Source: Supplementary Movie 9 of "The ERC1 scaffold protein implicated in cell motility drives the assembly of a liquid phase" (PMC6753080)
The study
The authors express GFP-tagged ERC1, a scaffold protein linked to cell motility, in cultured cells and study how it is organised in the cytoplasm and how it moves. They compare the full-length protein with truncated forms, including ones lacking parts of the N-terminus that are predicted to be disordered.

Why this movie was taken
It is one of three matched photobleaching movies (full length, Δ51, Δ147). This one shows a COS7 cell transfected with GFP-ERC1-Δ147, which lacks the whole predicted disordered N-terminal region (about 147 residues). Single-channel confocal imaging, central cytoplasmic plane; grey level is GFP fluorescence, so brighter means more GFP-ERC1-Δ147. A spot 2 µm across within a large GFP-positive cytoplasmic area is bleached with a 488 nm laser (one iteration, 0.2 s); the white arrow marks the spot. One frame every 0.2 s, 24 s in total. The file has about twice as many frames as distinct images, so frames are repeated. No clock or scale bar is visible in the frames supplied.

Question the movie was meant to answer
What happens to the GFP signal in and around the bleached spot over time, and how fast, when the N-terminal region is missing?

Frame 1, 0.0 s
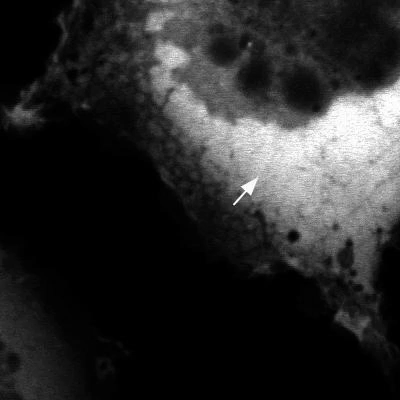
This COS7 cell is overexpressing GFP-ERC1-Δ147, and the protein has built up in a large, dense domain in the central cytoplasm. Full-length ERC1 is a largely coiled-coil scaffold that self-associates and, in other work, joins liprin-α1 and LL5 proteins in platforms near the edge of migrating cells, where it supports protrusion and adhesion turnover. Disordered regions in such scaffolds can provide weak, multivalent contacts that hold condensates together; in another study ELKS1 (ERC1) lacking this N-terminal stretch became mostly diffuse instead of forming puncta [PMC10267580]. Δ147 keeps most of the coiled coils.

The bright domain changes abruptly to much dimmer cytoplasm along part of its border. That could be the edge of a concentrated assembly, or membranes and crowded organelles could be keeping a soluble pool on one side; one image cannot tell these apart, nor a liquid from a gel. The border is irregular and jagged in places rather than smoothly rounded. Dark round bodies, probably vacuoles or other organelles, exclude the protein, and the large dim region beyond the domain may be the nucleus.

Bleaching will test whether molecules exchange: mobile protein should refill the spot from its surroundings, whereas tightly bound protein should leave it dark. The signal at the arrow tip is still continuous with its surroundings, so this is the pre-bleach state; near-saturated areas may hide density differences.

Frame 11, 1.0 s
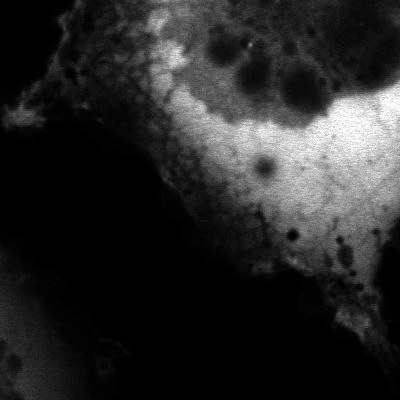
The laser has switched off the GFP on ERC1-Δ147 in one small patch of the domain, so unbleached and bleached molecules are now separated in space. The protein itself should still be there; only its fluorescence is lost. The domain held steady through 0.8 s, then a round dark spot appeared by 1.0 s just beyond the former arrow tip, while the surrounding signal stayed bright.

That the spot is still sharply localised is already informative. Free GFP in cytoplasm would cross 1 µm in tens of milliseconds and largely blur such a mark within one frame, so most ERC1-Δ147 here probably moves more slowly, held by self-association, binding partners or crowding. This does not show that it is immobile. The spot has a soft rim and its centre is less black than the nearby vacuole-like body, which could reflect early exchange, incomplete bleaching or the laser's own profile. The refilling rate in the coming seconds will separate slow exchange from a fixed network.

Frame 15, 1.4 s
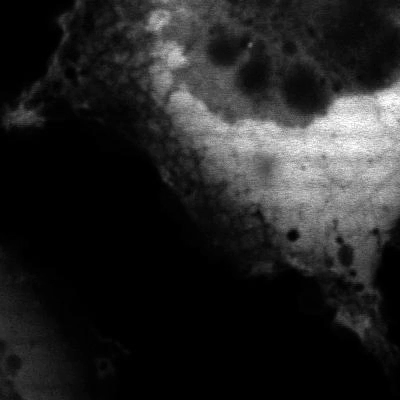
ERC1-Δ147 is exchanging quickly: unbleached molecules move into the bleached patch while bleached ones spread out and are diluted. Measured against the domain beside it, the patch climbs from about 26% of its pre-bleach level at 1.0 s to 42% at 1.2 s and just over 50% at 1.4 s, so about a third of the lost signal returns in 0.4 s. The shadow widens and softens as it fills and stays in place, which fits diffusion better than flow. Supply from above and below the focal plane is likely too, and some GFP recovering from a reversible dark state could contribute. The neighbouring cell also starts to dim at this moment, so the patch has to be read against its surroundings.

Most of the protein here therefore cannot be locked in a fixed network. Exchange is much slower than for free GFP, probably because of the protein's size, self-association and crowding. Losing the N-terminus seems to matter: 0.4 s after the same kind of bleach, the spot stands at only about 15% in the matched full-length movie and 25% in the Δ51 movie, one cell each.

The domain's jagged border barely changes, so molecules can move inside while its outline holds. The nearby vacuole-like body stays dark, as expected for a compartment that excludes the protein.

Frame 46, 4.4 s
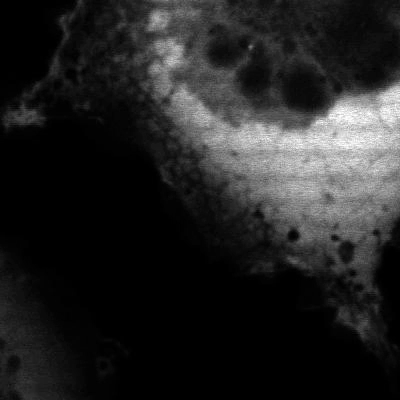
ERC1-Δ147 has nearly finished refilling the bleached patch, so most of the protein in this part of the domain is free to exchange. Relative to the domain beside it, the patch reaches about 65% of its pre-bleach level at 1.8 s, around 80-85% by 3 s and 90-95% by 4.4 s. Half of the lost signal is back about 0.7-0.8 s after the first bleached image. For a spot of 1 µm radius, that and the early widening of the shadow suggest diffusion of a few tenths of a µm²/s, a rough figure because exchange already occurs during the bleach. The late part is a shallow, broad shadow that scan banding soon hides from the eye, as expected when bleached molecules disperse through a much larger pool. A large static fraction would have left a localised dark spot, although several percent could still be bound.

Despite this internal mixing, the domain keeps its abrupt, scalloped border with the dimmer cytoplasm. A liquid-like condensate could do this, with molecules moving freely inside but retained by weak mutual contacts, and so could confinement by organelles or membranes. Bleaching inside the domain does not test exchange across that border.

Small dark specks, probably vesicles or other organelles, lie within the domain; one sharpens at about 3.2-3.9 s and is still there at 4.4 s.

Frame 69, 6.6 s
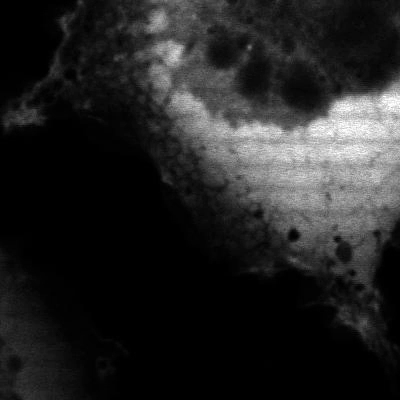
GFP-ERC1-Δ147 is approaching a dynamic steady state. Molecules presumably keep exchanging as fast as before, but with bleached and unbleached copies largely mixed, that traffic hardly shows. By eye the bleached site matches its surroundings from 4.4 to 6.6 s; measured against the neighbouring domain, it rises only slightly and stands at about 93-97% of its pre-bleach level. Such a slow tail is expected when bleached molecules spread ever more thinly into a large pool, and a small, more tightly bound fraction could hide in it. The shifting horizontal bands are scan noise and set the limit on telling these apart.

The domain's shape persists far longer than molecules take to mix within it. Its scalloped edge against the dimmer cytoplasm keeps the same lobes, and the smaller bright patches nearby neither dissolve nor clearly fuse. Retention by weak self-association or confinement by surrounding membranes could both explain this.

The larger vacuole-like bodies barely move, while one small dark speck within the domain stays near the same place, so organelles here look crowded or tethered even though the scaffold protein around them is mobile.

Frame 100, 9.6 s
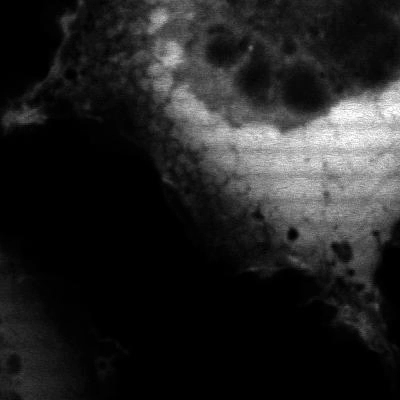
The ERC1-Δ147 assembly is slowly reshaping at its edge while its interior stays fully mixed. No dark patch returns at the bleached site through 9.6 s, so there is still no sign of a sizeable bound pool. Along the border facing the large dark bodies, the lobes seen at 6.6 s merge into a smoother contour by about 8.2-8.6 s, leaving one pointed notch, so my earlier statement that the lobes persist holds only for shorter times. A deformable, liquid-like boundary would allow this, but nearby organelles or membranes could be pushing it, and slight focal drift could contribute. The notch argues against simple rounding by surface tension.

Next to the oval vacuole-like body, a small dark organelle closes up against it by about 7.6-8.2 s; contact, overlap or fusion cannot be distinguished. Thin dark threads also become clearer within the domain, probably membrane or cytoskeletal structures excluding the scaffold, suggesting it fills the space around existing cell structures.

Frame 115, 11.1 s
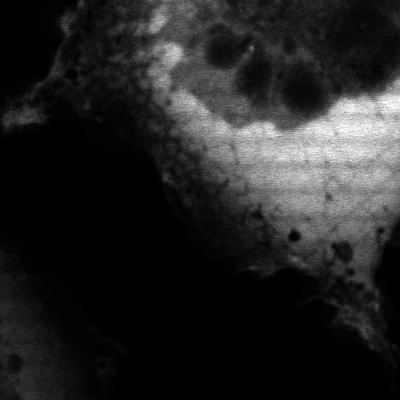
The ERC1-Δ147 assembly stays at steady state inside while its border shifts slightly. The bleached site remains indistinguishable from its surroundings through 11.1 s, which adds no evidence for a slow or bound pool.

Along the border facing the large dark bodies, the pointed notch becomes a broader, stepped indentation by about 10.9-11.1 s, and a second small indentation beside it sharpens. The smoothing I described at 9.6 s therefore looks more like small back-and-forth fluctuation than progressive rounding. A soft boundary pressed by neighbouring organelles or membranes would probably behave this way, though slight focal change could also contribute.

The cytoplasm between this border and the dark bodies holds an intermediate GFP level, either a more dilute ERC1 pool or blur from the domain above or below. Inside the domain, the small dark specks shift only slightly and a thin dark thread becomes clearer, so embedded structures move little while the scaffold around them stays mobile.

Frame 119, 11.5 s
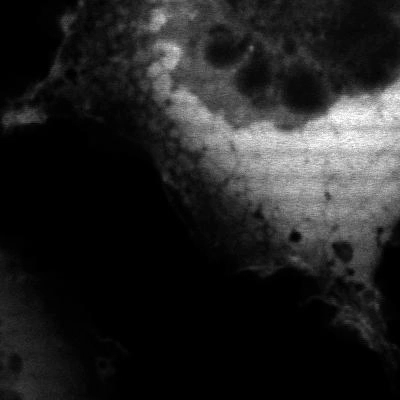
ERC1-Δ147 stays well mixed inside the domain, and the bleached site remains indistinguishable from its surroundings at 11.5 s, so the fast-exchange reading stands.

What changes is how the protein fits around its neighbours. The small bright patch beside the main domain has curved around a dark core since about 7 s; by 11.5 s the core lies closer to the patch's outer flank and the protein around it thins on that side, giving a hook. A vesicle or other organelle that excludes ERC1 has probably sat inside the patch for several seconds and is now moving toward its edge, although a slow change of focus could look similar. The indentation in the border below the largest dark body also becomes rounder, as if a small organelle were pressing into a soft edge.

These changes are local, and the rest of the cell's structure does not jump at this moment. The protein looks moulded around organelles, which supports space-filling more than free rounding.

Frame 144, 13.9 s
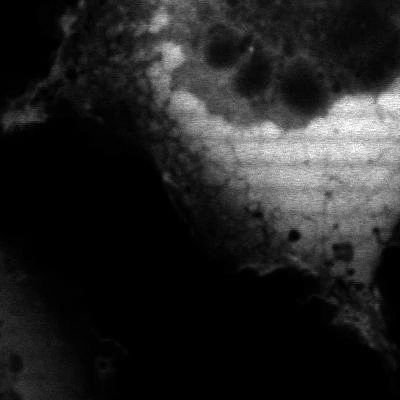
ERC1-Δ147 stays mobile inside the domain while its border keeps remodelling around neighbouring structures. The bleached site is still indistinguishable from its surroundings at 13.9 s, so no sizeable slow pool has appeared.

A thin dark cleft in the border near the possible nucleus becomes easier to see. It has partly set off a lobe of the domain since the start of the movie, and by 12-13.9 s its centre is about 20% darker than its flanks, compared with 15-17% before. Such a narrow, lasting gap is probably a membrane sheet or tubule, perhaps ER, that excludes the scaffold; true splitting of the assembly is less likely, since the two sides remain joined below.

The hook-shaped patch becomes a more compact body as its dark core shifts to the outer flank and opens there, leaving a dark body lodged in an indentation by 13.8 s. An excluded organelle leaving the patch sideways, with ERC1 closing behind it, fits this best, though movement through the plane could contribute. That closing suits a mobile, deformable pool, but persistent indentations elsewhere still argue for confinement by neighbours.

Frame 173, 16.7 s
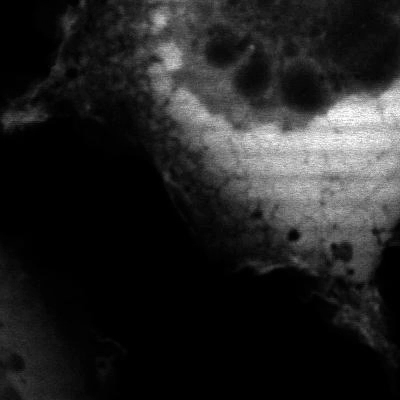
ERC1-Δ147 keeps a stable, well-mixed interior while its edge fluctuates over seconds. The bleached site shows no residual shadow through 16.7 s, so the fast, nearly complete recovery still stands.

Below the largest dark body, a distinct rounded lobe of the domain broadens into a flatter shoulder from about 14.9 s, ending in a small stepped notch. The cleft near the possible nucleus keeps the same depth, about 20% below its flanks, with the lobe beyond it still joined to the domain. A lasting gap that neither closes nor cuts through argues against splitting and fits a thin membrane that excludes the scaffold.

A small dark organelle inside the domain loses its sharp outline after 14.4 s, probably by leaving the plane, and the protein appears to fill its place. In the small neighbouring patch, the dark body at the outer flank stands out clearly at 15-16.7 s, while the protein beside it forms a compact, rounded mass. ERC1 therefore seems to reoccupy space that an organelle vacates. The pale strip of cytoplasm between two vacuole-like bodies stays much as before. Slight focal drift could contribute to some of these changes.

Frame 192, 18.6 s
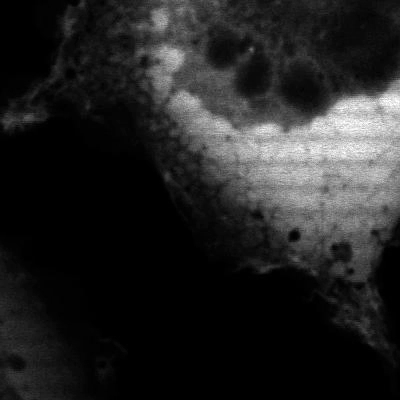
The ERC1-Δ147 assembly keeps reshaping at its border while its interior stays well mixed, and the bleached site still shows no residual shadow at 18.6 s.

Below the largest dark bodies, the flat shoulder I described at 16.7 s changes back into a small rounded lobe by about 17.0-17.3 s. A sharp notch beside it then stays in place through 18.6 s, while the contour beyond the notch becomes a smoother slope. The lobe's return supports reversible fluctuation over steady rounding. The fixed notch suggests a local constraint, probably a membrane or small organelle pressing into a soft edge.

The end of the domain near the smaller bright patch looks rounder. The thin dark gap at their junction, visible since the start of the movie, keeps about the same contrast, so it is more likely a lasting membrane or organelle between two pools than a bridge now breaking. The outermost bright patch begins to round up, its short-to-long axis ratio rising from about 0.55 to 0.7 between 17.5 and 18.5 s; surface tension could do this, but so could a different cross-section through the patch.

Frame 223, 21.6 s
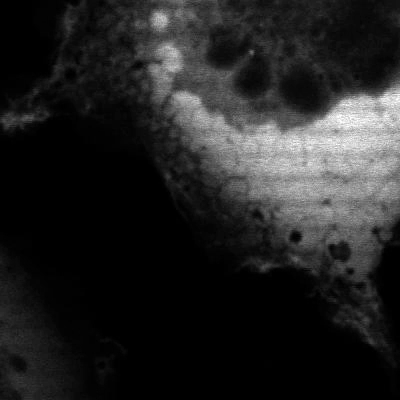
ERC1-Δ147 stays well mixed inside the domain, with no shadow at the bleached site through 21.6 s, while the protein keeps moulding around neighbouring structures.

Below the largest dark bodies, the small lobe alternates between a rounded and a peaked outline, ending peaked, while the notch beside it stays nearly in place. That supports a soft edge fluctuating against a local constraint. The outermost small bright patch is nearly circular by about 19.5 s, with a short-to-long axis ratio near 0.9, and then varies between 0.7 and 0.85; its neighbour develops a rounder lobe. This fits liquid-like rounding where the protein is less confined, but the same patch was almost as round at about 4 s before it elongated, so shape fluctuation or a changing cross-section is at least as likely. The dark gap between the second patch and the main domain persists, but dim signal still bridges part of it, so separation remains unproven.

By 21.6 s, a thin dark outline around a round area of moderately bright protein at the domain's dimmer flank is clear. Parts of it have been visible since the first seconds, so it is probably a lasting membrane around part of the pool, or the border of a small ERC1 compartment. Within the domain, a compact dark speck is again sharp from about 20.5 s, near where one was lost earlier.

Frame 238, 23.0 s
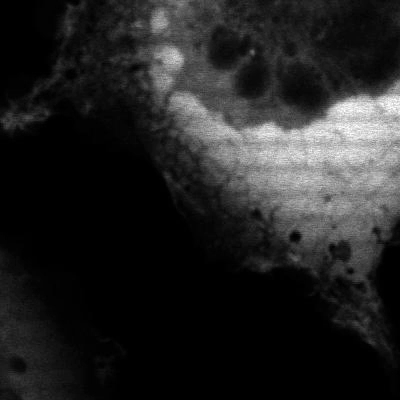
ERC1-Δ147 remains freely exchanging inside the domain to the end of this interval: no shadow has re-emerged at the bleached site by 23.0 s, about 22 s after the bleach. Nearly all the detectable protein here is therefore mobile without the disordered N-terminus.

The border keeps fluctuating. Below the largest dark bodies, the notch beside the small lobe becomes shallower and rounder by 22.5-23.0 s, and the stepped contour toward the domain's end becomes a smoother slope, so that constraint is softer than I suggested. The second bright patch gains a rounder upper lobe, but the outermost one becomes slightly more elongated again, its axis ratio falling from about 0.84 to 0.72. Rounding by surface tension is thus not a steady trend here.

The thin outline at the dimmer flank is fainter and interrupted at 23.0 s, as it has been at many earlier times, so a persisting membrane moving slightly in and out of focus is likelier than one that has come and gone. Slight focal drift could contribute to these shape changes.

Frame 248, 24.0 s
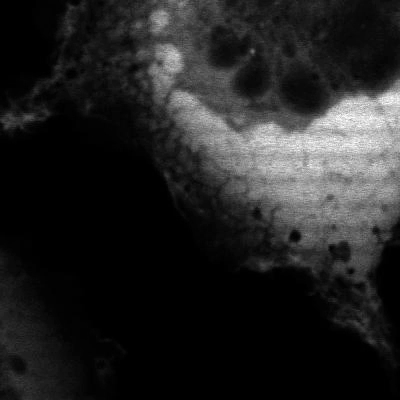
GFP-ERC1-Δ147 ends the movie well mixed inside its domain: the bleached site shows no residual shadow at 24.0 s and stands at about 97-100% of its pre-bleach level relative to its surroundings. About 90% of that recovery came within roughly 3 s of the bleach, and there is no sign of a sizeable immobile pool.

The thin round outline at the dimmer flank is clear again by 23.5-24.0 s, which fits a membrane that stays around part of the pool and moves slightly in and out of focus. A fine dark thread is distinct within the domain from 23.2 s, at a place where it showed faintly from about 19 s, probably a membrane or cytoskeletal structure around which mobile ERC1 exchanges.

The notch beside the small lobe sharpens again, and the outermost bright patch regains a rounder outline, so both changes look reversible. Overall, ERC1-Δ147 behaves as a mobile, deformable pool moulded by organelles; recovery inside the domain cannot by itself show that it is a phase-separated liquid. The disordered N-terminus is not required for this mobility and, if anything, slows it: at the same stage the bleached spot is back to only about three quarters in the matched full-length movie and 80-90% in the Δ51 movie, one cell each.

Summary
ERC1 is a self-associating, largely coiled-coil scaffold. In this COS7 cell, overexpressed GFP-ERC1-Δ147 fills a large, dense cytoplasmic domain with an abrupt border toward the probable nucleus and a graded flank toward the cell edge. Bleaching switched off GFP in one patch between 0.8 and 1.0 s. Unbleached protein then moved in, probably by diffusion: relative to the domain beside it, the patch rose from about 26% of its pre-bleach level at 1.0 s to 42% at 1.2 s, just over 50% at 1.4 s, about 70% at 2.0 s, 80-85% at 3 s and 90-95% at 4.4 s. The shadow widened as it filled, and the patch ended at 97-100%.

Once bleached and unbleached copies had mixed, exchange presumably continued unseen. The domain kept its overall form while its border made small, mostly reversible changes around dark organelles that exclude the protein. A cleft, a gap and a round outline that look like membranes lasted most or all of the movie. Mobile molecules inside a lasting, deformable domain fit a liquid-like pool. Confinement of soluble protein by membranes fits too: exchange across the border was not tested, classical FRAP does not by itself identify phase separation [PMC9758202], and ELKS1 without its N-terminal disordered region was mostly diffuse in another study [PMC10267580].

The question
Without its N-terminal region, ERC1 exchanges fast and almost completely. Half of the lost signal returned about 0.7-0.8 s after the first bleached image and 90% of the recovery within about 3 s, followed by a small slow tail, with no sizeable immobile pool. The loss stayed centred on the spot and spread into a broader, shallower shadow before disappearing.

The matched movies show that the deletion goes with faster exchange. Measured the same way, half of the lost signal took about 2.3 s to return for Δ51 and 5.5 s for full length, and at the end those spots stood at about 80-90% and 75%. This is one cell per construct, with domains of different shape and brightness. Bleaching and sampling each take 0.2 s, so the earliest recovery is unresolved, and a diffusion coefficient of a few tenths of a µm²/s is only a rough estimate. Scan bands could hide a few percent of bound protein.

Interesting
1. The domain's edge is sharp beside the intermediate-level cytoplasm around the large dark bodies but graded toward the periphery (all frames shown). Two ERC1 phases, or membranes crowding one side, could explain this. The difference is clear, its cause uncertain. Bleaching half the domain across each edge, with an ER or membrane marker, would test it.

2. A small dark organelle closes against an oval one below the bleached site (4.4-8.4 s), yet a two-part outline remains to 24.0 s. Docking or overlap seems likelier than complete fusion; confidence is moderate. Lysosome and endosome markers with fast z-stacks would help.

3. A small bright patch beside the domain curves around a dark core from about 7 s; the core then shifts to the patch's flank by about 14 s and the protein closes into a compact body. ERC1 may flow around an organelle leaving the patch, or the plane may cut a tilted object; confidence is moderate. A vesicle marker such as Rab6 with fast z-stacks would distinguish these.

